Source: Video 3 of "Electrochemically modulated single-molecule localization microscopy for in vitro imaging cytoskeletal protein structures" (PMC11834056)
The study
The authors stain purified, Taxol-stabilised porcine brain microtubules (and rabbit muscle actin) with cresyl violet, a redox-active dye that is fluorescent when oxidised and dark when reduced. The proteins lie on a transparent indium tin oxide electrode, and the authors test whether cycling its potential can help single-molecule localization imaging.

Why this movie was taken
It is the control, with no potential scanning. It is a zoomed-in, single-panel greyscale view of one microtubule in buffer (0.2 mg/mL microtubules, 3.6 nM cresyl violet); brightness is cresyl violet fluorescence, excited at 594 nm. No cells are present. Camera exposure was 0.2 s per frame, and the control experiment lasted as long as 16 potential cycles of 14 s; how the movie's frames map onto that time is not stated. No scale bar or clock; the supplier gives a typical microtubule length of about 2 µm.

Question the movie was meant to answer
How does the fluorescence of a dye-stained microtubule behave over time, in brightness and shape, when no electrochemical modulation is applied?

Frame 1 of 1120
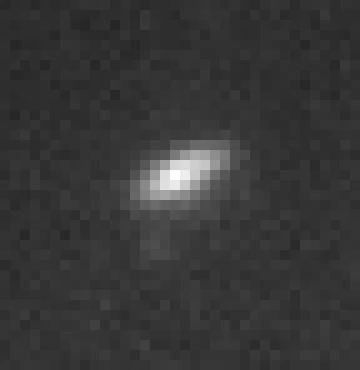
A Taxol-stabilised microtubule is lying on the electrode with many of its cresyl violet molecules in the oxidised, fluorescent form, since it already stands out strongly from the dim surroundings with no potential scan driving it. Microtubules are hollow tubes, about 25 nm wide, built from αβ-tubulin dimers. In cells their ends switch between growth and shrinkage, but Taxol binds β-tubulin and strengthens the lattice, so this purified polymer should neither grow nor shorten appreciably. Cresyl violet is cationic and probably associates with tubulin's acidic surface, though the frame cannot show how it binds.

The control asks what this dye population does without imposed redox cycling: bleach, blink spontaneously, exchange with dye in the buffer, or move with a loosely held filament. If every 0.2 s exposure is included, 1120 frames would span 224 s, exactly 16 cycles of 14 s.

The signal forms one short, continuous rod, so individual dyes are not resolved, and diffraction sets its apparent width. It is brightest off-centre and fades toward one end, suggesting uneven labelling, a tilted filament or overlapping fragments. A faint patch beside it could be a weakly labelled fragment or adsorbed dye. One frame cannot establish stability.

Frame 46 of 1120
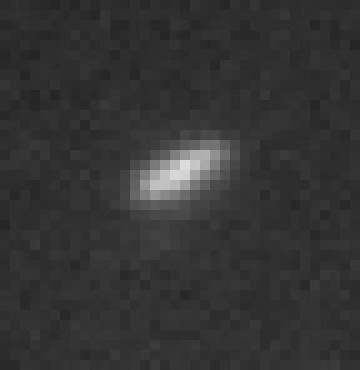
The microtubule keeps its length and orientation while the emission of its dye population fluctuates without any potential being scanned. Its fluorescence dims by roughly 10% at first, returns to about its starting level near the middle of the interval, then falls again. That recovery argues against bleaching alone, which would be irreversible. Dyes probably enter and leave dark states spontaneously, or bound dye exchanges with the dilute pool in the buffer. Small shifts in focus or laser power could also change the brightness.

The brightest stretch does not keep one position: the initial off-centre peak gives way to a more even distribution along the rod. This makes a fixed tilt or overlap less convincing as the sole cause of the early unevenness, and fits different dyes dominating at different moments. Because many still emit together, the rod never breaks into separate molecules.

The neighbouring patch loses a compact spot within the first few frames and keeps only a weak haze. The spot carried about 2-3% of the filament's signal, so it was probably a single dye going dark or leaving. A lasting overall loss of dye signal is not yet established.

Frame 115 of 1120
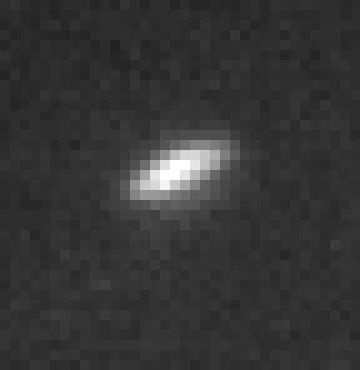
The cresyl violet on this microtubule still shows no net bleaching: its emission rises and falls repeatedly, then climbs by about 20% within four frames at the end, to the strongest level of this interval. Dyes therefore return to, or arrive in, an emitting state without an electrode scan, by spontaneous dark-state recovery or binding from the buffer. The gain spans most of the rod and peaks near its middle, so a shared change in laser power or focus remains possible.

On the bare electrode far from the filament, a compact spot switches on abruptly, lasts about 2 s if no exposures were skipped, and switches off as abruptly. That on-off behaviour suggests one dye adsorbing and then leaving or going dark, as exchange with the buffer would produce. It carries only about 2% of the filament's signal, so if it is one dye the rod holds some 40 emitters. The mixing ratio predicts far fewer: 3.6 nM dye against about 1.8 µM tubulin dimers gives six or seven on a 2 µm microtubule. The dye probably concentrates on this filament, or several microtubules lie together.

The rod keeps its length and orientation but has moved slightly sideways since the start, most likely by stage drift.

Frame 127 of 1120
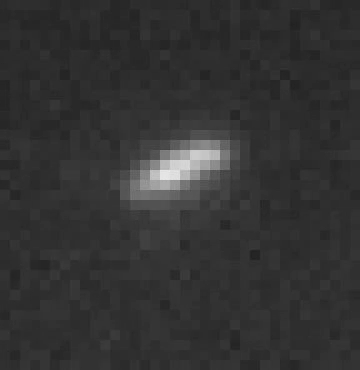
Different stretches of the microtubule take turns dominating the emission, which points to local dye switching rather than a change shared by the whole filament. The strong surge fades within two frames, and the end that had been lit with it stays dimmer. The peak then jumps toward the opposite end, returns near the middle as the signal partly recovers, and finally spreads into two brighter stretches as the rod dims again. The filament's ends stay put over this short interval, so sliding cannot explain the moving peak, and laser power alone would scale all stretches together. Slight focus changes on a tilted filament could still contribute.

If one dye carries about 2% of the signal, as the lone spot on the electrode suggested, the lost surge of nearly 20% would need several dyes to go dark or detach almost together, while smaller shifts in the profile need only two or three. If no exposures were skipped, the whole sequence takes about 2.4 s. The climb in my last note was therefore a brief fluctuation, not the start of a trend.

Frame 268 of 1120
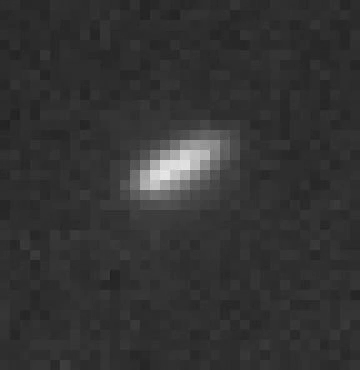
The microtubule's cresyl violet population keeps emitting with no net loss, so any bleaching is either slow or offset by dark-state recovery or by fresh dye binding from the buffer. Its signal flickers by up to about 15% either side of a nearly flat level. If every exposure is included, this lasts about 28 s, or two of the 14 s cycles that are omitted here. Most of the flicker is gone within two frames, so single rises and falls should not be read as trends.

The rod stays continuous throughout. Six or seven dyes that spent much of their time dark should sometimes leave gaps, so this filament carries more dye than the average mixing ratio predicts. Too many overlap to be localized singly. Photon noise is not enough to explain the flicker, because neighbouring points along the rod brighten and dim together over about the width of a single-dye image, while the two ends vary almost independently. Local switching or exchange fits this better than a laser change.

The faint patch beside the filament flashes as a compact spot more than once, at one point staying brighter for about 5 s before sinking back. Its size and strength resemble the lone electrode spot, so single dyes probably visit it. The filament keeps its length and orientation while drifting slowly with its surroundings.

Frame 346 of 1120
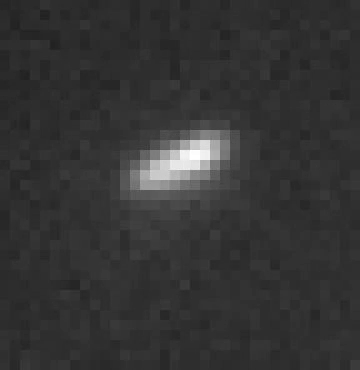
Cresyl violet emission on the microtubule steps up by about 10-15% about 40% of the way through this interval and holds a brighter, strongly flickering state almost to the end. The unmodulated dye can therefore gain signal, not merely keep it. In the last 13 frames (about 2.6 s if no exposures were skipped) one brief loss is lopsided: the half that was brightest at the peak dims sharply, while the opposite end rises and becomes the new maximum. Laser power would dim both halves alike, so different dyes going dark and lighting up, or leaving and binding, is the likelier cause. A focus change on a tilted filament remains possible. The peak clips the display, so the true swing may be larger.

Triplet states in related dyes usually last far less than 0.2 s. The slower rise therefore probably reflects dye exchange with the buffer, or a longer-lived reduced form that reoxidises spontaneously. The filament's length and orientation are unchanged, and the average signal ends above where the interval began, so there is still no net bleaching.

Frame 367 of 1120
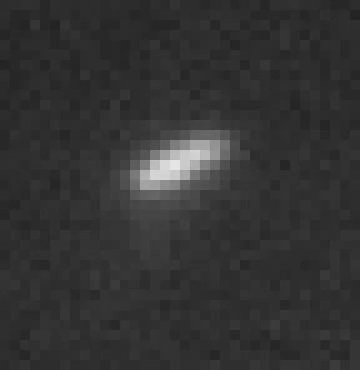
The microtubule's cresyl violet emission passes through one spontaneous surge: it dips and evens out along the filament, climbs unevenly for about 15 frames to a peak that clips the display, then falls within about four (roughly 3 s and 0.8 s if no exposures were skipped). The end that led before the dip loses its lead within three frames. The surge then lights the middle and both halves, raising the total by some 20%, and one half fades before the other. That uneven fading again fits local dye switching or exchange, though most of the rod brightens, so a shared focus or laser change may contribute.

The faint patch beside the filament returns near the end of the surge and stays as a haze when the rod dims. It is probably adsorbed dye or a weakly labelled fragment.

The surge is shorter than one 14 s cycle. It is also small beside the response to potential: in the companion movie with cycling, a microtubule's signal falls by roughly 90% in every cycle. Spontaneous fluctuations of this size could not be mistaken for that. The filament's length and orientation are unchanged.

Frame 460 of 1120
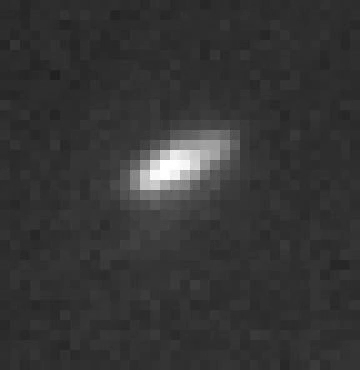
Cresyl violet on this microtubule is still not being used up about 40% of the way through the movie; its average signal is about 15% higher than at the start. Emission is fairly strong early in the interval, sinks to a low point, then recovers until the middle clips the display. Individual organic dyes often bleach within seconds to minutes under single-molecule excitation, so bound dyes would be expected to show losses by now unless the illumination is gentle. Probably spent dyes are replaced from the buffer, as in PAINT-type imaging, and binding slightly outpaces loss, but recovery of the same molecules from dark states would look alike.

The recovery is uneven. Compared with the start of the interval, the middle and one half gain strongly while the opposite end stays about level. Laser power alone would lift both, so this again favours local switching or exchange, although focus on a tilted filament remains possible. The bright stretch also shifts from that half's end toward the middle and partly back. The filament's length and orientation are unchanged, as expected for a Taxol-stabilised lattice held on the surface.

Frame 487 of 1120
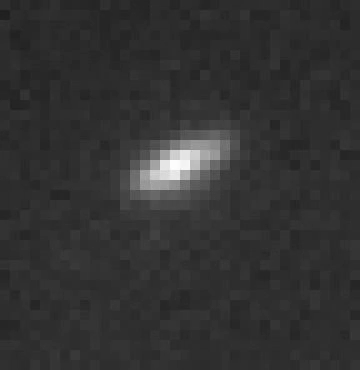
The microtubule's cresyl violet population holds a bright state for most of this interval, then loses part of it within about two frames (at most about 0.4 s if no exposures were skipped). Its middle clips the display for some 23 frames, longer than the earlier surge, so dye emission can persist as well as flicker without a potential scan, and clipping may hide changes at the peak.

The closing loss, about 15%, lowers the middle and the end that is usually weaker most, with less change at the other end. The faint neighbouring haze also fades, so a shared focus or laser change may contribute alongside dye switching or detachment.

The rod is roughly two and a half times longer than wide. If this zoom shares the scale of the study's 80 µm full-field movie, it is a little over 2 µm long, which matches the supplier's typical microtubule. It is also wider than the single-dye spots seen beside it, so it may be several microtubules lying together, or slightly out of focus. A bundle would help explain its heavy labelling and unbroken signal. Its length and orientation are unchanged.

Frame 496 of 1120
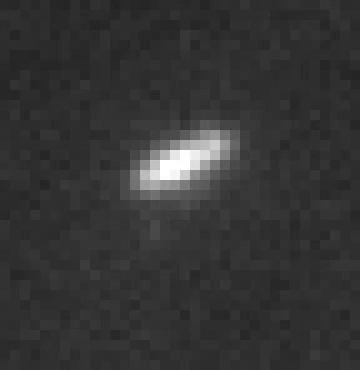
Cresyl violet on the microtubule regains most of the signal it had just lost. The middle starts recovering within two frames, and within four (about 0.8 s if no exposures were skipped) it clips the display again and both ends are brighter. The closing loss in my last note was therefore a brief dip, not lasting bleaching. The gain along most of the rod allows a shared focus or laser change, but dark-state recovery or new binding could also restore it. Free dye at up to 3.6 nM would be about two molecules per cubic micrometre, each diffusing a micrometre in about a millisecond, so delivery from the buffer is fast enough in principle.

The middle then stays bright while the usually weaker end dims and, in the last frame, rises again. Laser power alone cannot produce that mismatch, so one or a few dyes near that end probably switched, although a single-frame gain could be noise or sharper focus. The filament's length and orientation are unchanged.

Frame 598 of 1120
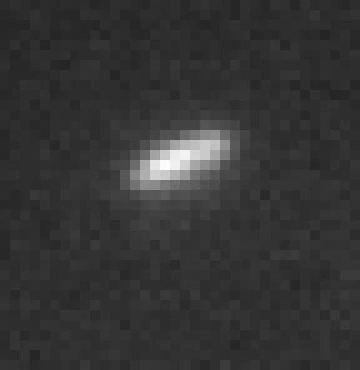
The microtubule's cresyl violet leaves its bright state but not for good. The middle clips the display in the samples across the first third of the interval, dims to an even profile by about halfway, rebounds, dims again, and partly recovers by the end. With samples 17 frames apart (3.4 s if no exposures were skipped), faster switching could be missed. The rebound argues against bleaching as the sole cause, though lower peaks late in the interval could hide a small permanent loss.

Compared with the start, the final loss is mainly in the middle, while both ends keep similar signal. A laser change would dim all three, so a few central dyes have probably gone dark or detached, although slight defocus could also soften the peak.

Even at its dimmest, the whole rod stays well above background. Without a potential scan, the dyes never become sparse enough in these samples to localize singly. The filament's length and orientation remain unchanged.

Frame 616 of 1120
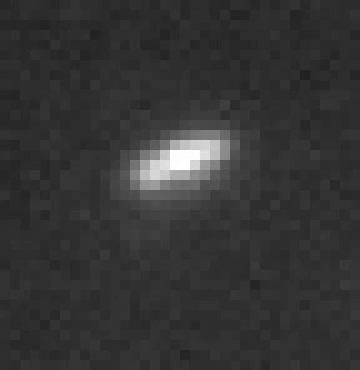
The microtubule's cresyl violet brightens several times in quick succession, not always on the same stretch, so separate groups of dyes seem to be turning on. The peak first wanders around the middle. One half then surges with the centre until both clip the display, while the opposite half stays modest. Within three frames (0.6 s if no exposures were skipped) that surge has faded, and it briefly repeats in the same half. About six frames after the fade the centre clips again, now with the opposite half brighter and the first half weaker than at its peak.

A laser change cannot swap the leading half, though focus drift on a tilted filament might. Each gain raises the total by roughly 5-10%. If one dye carries about 2%, that needs only a few dyes leaving a dark state or binding from the buffer.

The renewed clipping weakens my suggestion that lower peaks might reflect a small permanent loss. The filament's length and orientation are unchanged, as expected for a Taxol-stabilised lattice.

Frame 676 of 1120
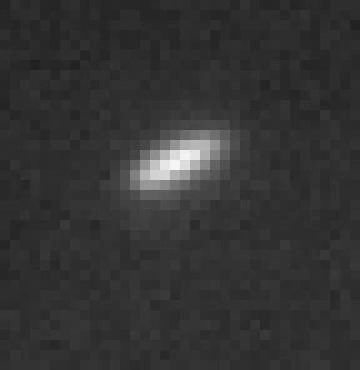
Cresyl violet emission on the microtubule settles into modest fluctuations around a bright middle, with no lasting loss about 60% of the way through the movie. The half that led at the start dims within ten frames (2 s if no exposures were skipped) while the opposite half holds its level or brightens. Unequal changes again favour local dye switching or exchange over laser power. Twice the whole rod drops by 15-20% and recovers within about two frames (0.4 s). Those brief, shared dips could be many dyes going dark together, but a momentary focus or laser change is at least as likely. Between dips the middle repeatedly clips the display, and the last sample is slightly dimmer. That final dip is within the range of earlier fluctuations, so it does not establish bleaching.

Because most of the rod stays lit throughout, losses to dark states, detachment or bleaching are probably balanced by recovery or fresh binding. These mild swings fit a heavily labelled filament, although clipping hides part of them. The filament's length and orientation are unchanged.

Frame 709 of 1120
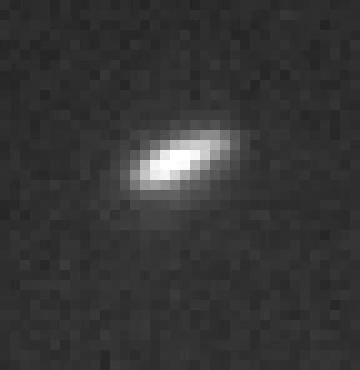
The microtubule's cresyl violet still recovers fully from its dips about 63% of the way through the movie. Its emission first weakens and evens out along the rod, returns to a bright centre, and dims again. In the final sample, six frames on (1.2 s if no exposures were skipped), it rises to the strongest level of the interval. The middle and the adjoining part of one half now clip the display, while the extreme ends gain much less. Dyes near the centre leaving a dark state or binding from the buffer could produce this, although sharper focus might also concentrate the signal there.

With no reducing potential applied, most bound dye probably rests in the oxidised, fluorescent form. If the buffer contains dissolved oxygen, it could help reoxidise any reduced dye, which would explain why the rod stays lit. These frames cannot separate that from dye exchange. The filament's length and orientation are unchanged.

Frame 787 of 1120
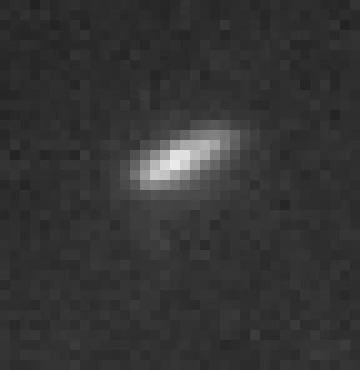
The microtubule's cresyl violet first stays bright with its halves alternating, then loses signal along the whole rod. Early on, the half that is usually stronger clips the display with the middle while the opposite half dims. Within about a dozen frames the opposite half has recovered strongly, as expected if separate dyes switch or exchange. The rod reaches one of its strongest levels some 30 frames before the end of the interval. It then falls by about a quarter until nothing clips, most of it within about 20 frames (4 s if no exposures were skipped), with the middle still leading.

This decline lasts longer than the sharp falls seen earlier. Because all stretches weaken, several dyes may be detaching, entering dark states or bleaching faster than they are replaced, or the laser may be weakening. The rod does not visibly widen, so strong defocus is less likely. With many overlapping dyes, losing them one by one would look gradual rather than stepped.

Earlier dips recovered, so permanent loss is not established about 70% of the way through. The filament's length and orientation are unchanged.

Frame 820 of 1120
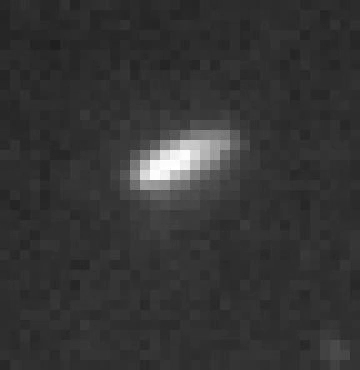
The microtubule's cresyl violet recovers from the long decline in my last note, so that loss was reversible and not mainly bleaching or a lasting laser drop. The middle clips the display again within 16 frames (3.2 s if no exposures were skipped). Emission then dims and splits into two brighter stretches, before the usually stronger half surges and clips while the opposite half gains little. This unequal recovery again favours separate dyes leaving dark states or binding from the buffer, though a focus change on a tilted filament remains possible.

In the last frame a faint, compact spot stands out on the electrode well away from the filament. It carries about 2% of the filament's signal, like the spot that came and went on another part of the electrode early in the movie. That similarity makes a single dye adsorbing from the buffer the likelier reading, which would support exchange, but a weakly labelled fragment is not excluded. If it is one dye, the rod carries some 40-50 emitters, though binding and illumination can change brightness per dye. The filament's length and orientation are unchanged.

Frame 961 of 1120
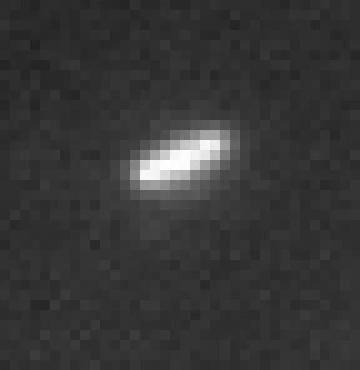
The microtubule's cresyl violet reaches its brightest state of the movie so far in this interval, so about 86% of the way through the dye population is still being renewed. The average signal is now over 20% above that of the first frames, and clipping hides part of the gain. The background does not brighten and the rod does not sharpen, so a stronger laser or better focus is not an obvious cause. Net dye binding or dark-state recovery probably is.

Flicker continues on top. The usually weaker half first brightens to join the middle, then dims while the stronger half clips the display. Two-thirds to three-quarters of the way through the interval nearly the whole rod surges. It then dips to an uneven profile with little clipping, and within the final 24 frames (4.8 s if no exposures were skipped) recovers almost end to end. The unequal changes fit separate dyes switching or exchanging.

The distant spot on the electrode fades within about six frames (1.2 s). That brief life fits a single dye detaching, going dark or bleaching better than a multiply labelled fragment, but cannot say which. The filament's length and orientation show no clear change.

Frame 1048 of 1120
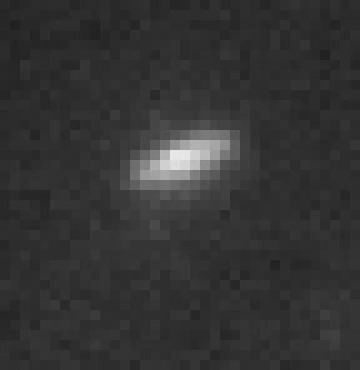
The microtubule's cresyl violet loses emission slowly and unevenly in this interval. Early dips are brief: one end dims while the middle clips the display, then brightens again, so dyes there were recovering or binding while others had gone dark or left. Over the last 58 frames (11.6 s if no exposures were skipped) the half beside the faint haze loses nearly a fifth of its signal on average, while the opposite half holds its level and the middle changes little. A laser change would not spare one half, so dyes in the fading half are probably detaching, going dark or bleaching faster than they are replaced. The strikingly dim closing frame is mostly a brief flicker, since the rod was much brighter two frames earlier.

Earlier losses recovered, so this one does not establish bleaching about 94% of the way through. It lasts nearly one 14 s cycle but is shallow. In the companion movie with potential cycling, a microtubule's signal falls by roughly 90% each cycle, so spontaneous loss of this size would not resemble electrochemical reduction. The filament's length is unchanged, though its apparent axis has turned by a few degrees since early in the movie. Lost emission therefore reflects dye state or occupancy, not depolymerisation.

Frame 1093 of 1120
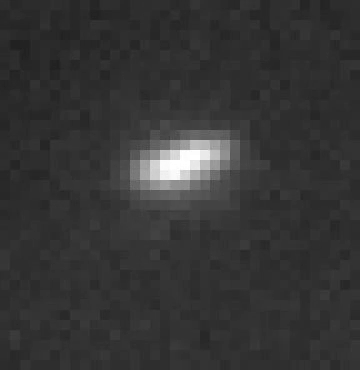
The microtubule's cresyl violet recovers from the dim frame that ended my last note, so about 98% of the way through the movie that dip has also proved reversible. The middle clips the display again within about nine frames (1.8 s if no exposures were skipped), with the gain leaning toward the half away from the haze. Over the next 20 frames or so (about 4 s) emission extends into the half beside the haze until most of the rod is bright. The far end then weakens while the centre stays clipped. A laser change cannot move the lead this way, so different dyes are probably leaving dark states or binding from the buffer in turn. On average the haze-side half regains only part of its earlier loss, while the far half is near its highest level of the movie. Dye occupancy has therefore shifted along the filament without a net loss.

By the end, the signal also lies very slightly to the side of its earlier position. Dye switching along a 25 nm tube should not shift it sideways, so stage jitter or filament movement may contribute. Length is essentially unchanged, and the apparent axis stays turned by a few degrees from its early direction.

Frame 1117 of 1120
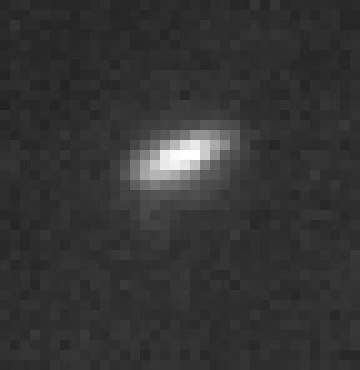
The microtubule nears the end of the movie with its cresyl violet still emitting strongly; its average signal is about 20% above that of the opening frames, a lower limit because the peaks clip. The unmodulated dye population therefore fluctuates with a slow net gain, not a progressive loss. The signal briefly forms two bright stretches, gathers at the middle, dips, and recovers until much of the rod clips the display. Over the last eight frames (1.6 s if no exposures were skipped) the half away from the haze fades most, by nearly a fifth, while the centre stays bright. That fits a few dyes there going dark or detaching, though slight defocus of a tilted filament could contribute.

The sideways offset in my last note is mostly gone within four frames, so brief jitter or noise explains it better than steady drift. The faint neighbouring haze also returns, probably adsorbed dye or a weakly labelled fragment.

Across the control, reversible dark states, buffer exchange, or both probably keep the dye lit, but cannot be separated here. Length stays nearly constant, as expected for a Taxol-stabilised lattice. Without potential scanning, the emission flickers but never becomes sparse enough to localize single dyes.

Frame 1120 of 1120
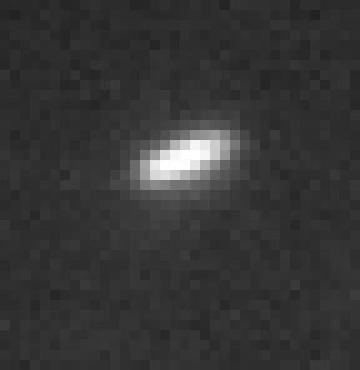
The microtubule's cresyl violet regains signal within two frames (0.4 s if no exposures were skipped), so the fade in my last note was another brief dip and the dye is still strongly emissive at the end of the movie. The half away from the faint haze, which had just faded, gains most, by over a quarter. The half beside the haze gains little, and its outermost end even dims slightly. A few dyes in the far half leaving dark states or binding from the buffer would explain this, but a slight shift along the filament or sharper focus could contribute. A rise in laser power would not favour one half.

The last two frames share almost the same background noise, so they may be near-duplicates and do not independently confirm the gain. The filament's length and orientation are unchanged over this step. The control therefore closes with a stable microtubule and reversible, uneven dye fluctuations on top of a slow net gain, with no sustained net bleaching.

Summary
A Taxol-stabilised microtubule holds a well-populated layer of cresyl violet that flickers but is not used up. With no potential applied, most bound dye probably rests in its oxidised, fluorescent form. The average signal rises by about 20% over the movie, a lower limit because the peaks clip the display. It steps up near frame 305, holds a bright middle around frames 460-515, sags towards frames 680-700 and rises again by 710-765. It loses about a quarter between frames 757 and 785, recovers by 870, peaks at frame 923 and ends high. Fast local flicker, mostly gone within two frames, rides on these slower swings. If every 0.2 s exposure was kept, the movie spans 224 s. Lone spots on the electrode and beside the filament, probably single dyes, carry about 2-3% of its signal, so it probably holds some 40-50 emitters. The rod may be a bundle, since it is wider than those spots. Its length stays within about 10%, any apparent change probably reflecting brighter ends and clipping. It drifts smoothly sideways by roughly 0.3 µm, mostly before frame 300, and its apparent axis turns by a few degrees late on. Stage drift is likely for the first; the second is unexplained.

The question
Largely answered for this one filament. Without modulation, the fluorescence neither cycles nor bleaches: it shows no rhythm at the 14 s cycle, flickers by about 5-6%, drifts in slower swings of up to about 25%, and gains overall. The companion movie with potential cycling has the same number of frames, and its microtubule falls by roughly 90% about every 70 frames, so the control differs clearly in depth and timing. The two ends vary almost independently at short times, which argues against laser power as the main cause. The background does not rise and the rod does not sharpen as the signal grows, so net dye binding or dark-state recovery probably explains the gain. The movie cannot separate those two, and clipping hides part of the change. The rod stays continuous, so dyes are never sparse enough to localize singly. It cannot show how far potential cycling improves localization.

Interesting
1. Opposite halves brighten and dim independently (near frames 333-345, 867 and 985). Individual dyes may switch or bind locally, perhaps at preferred lattice sites. Moderately sure, since focus on a tilted filament could mimic part of it. Washing out free dye would test this: continued recovery would indicate dark-state return, and steady decay would indicate exchange.

2. Compact spots switch on and off on the electrode away from the filament, for about 2 s at frames 69-77 and about 1 s from frame 820, at similar brightness. They may be single dyes adsorbing and then leaving or going dark. Moderately sure. Counting such spots against dye concentration, on bare and tubulin-coated electrodes, would test it.

3. The faint patch beside the filament stays as a weak haze and flashes as a compact spot (frames 1, 159, about 189-213, 411), but does not brighten with the filament. Single dyes may visit it briefly while the tubulin lattice retains or gains dye. Low confidence, because it is near background. Marking tubulin with a second, covalent label would show whether the patch is a fragment or adsorbed dye.

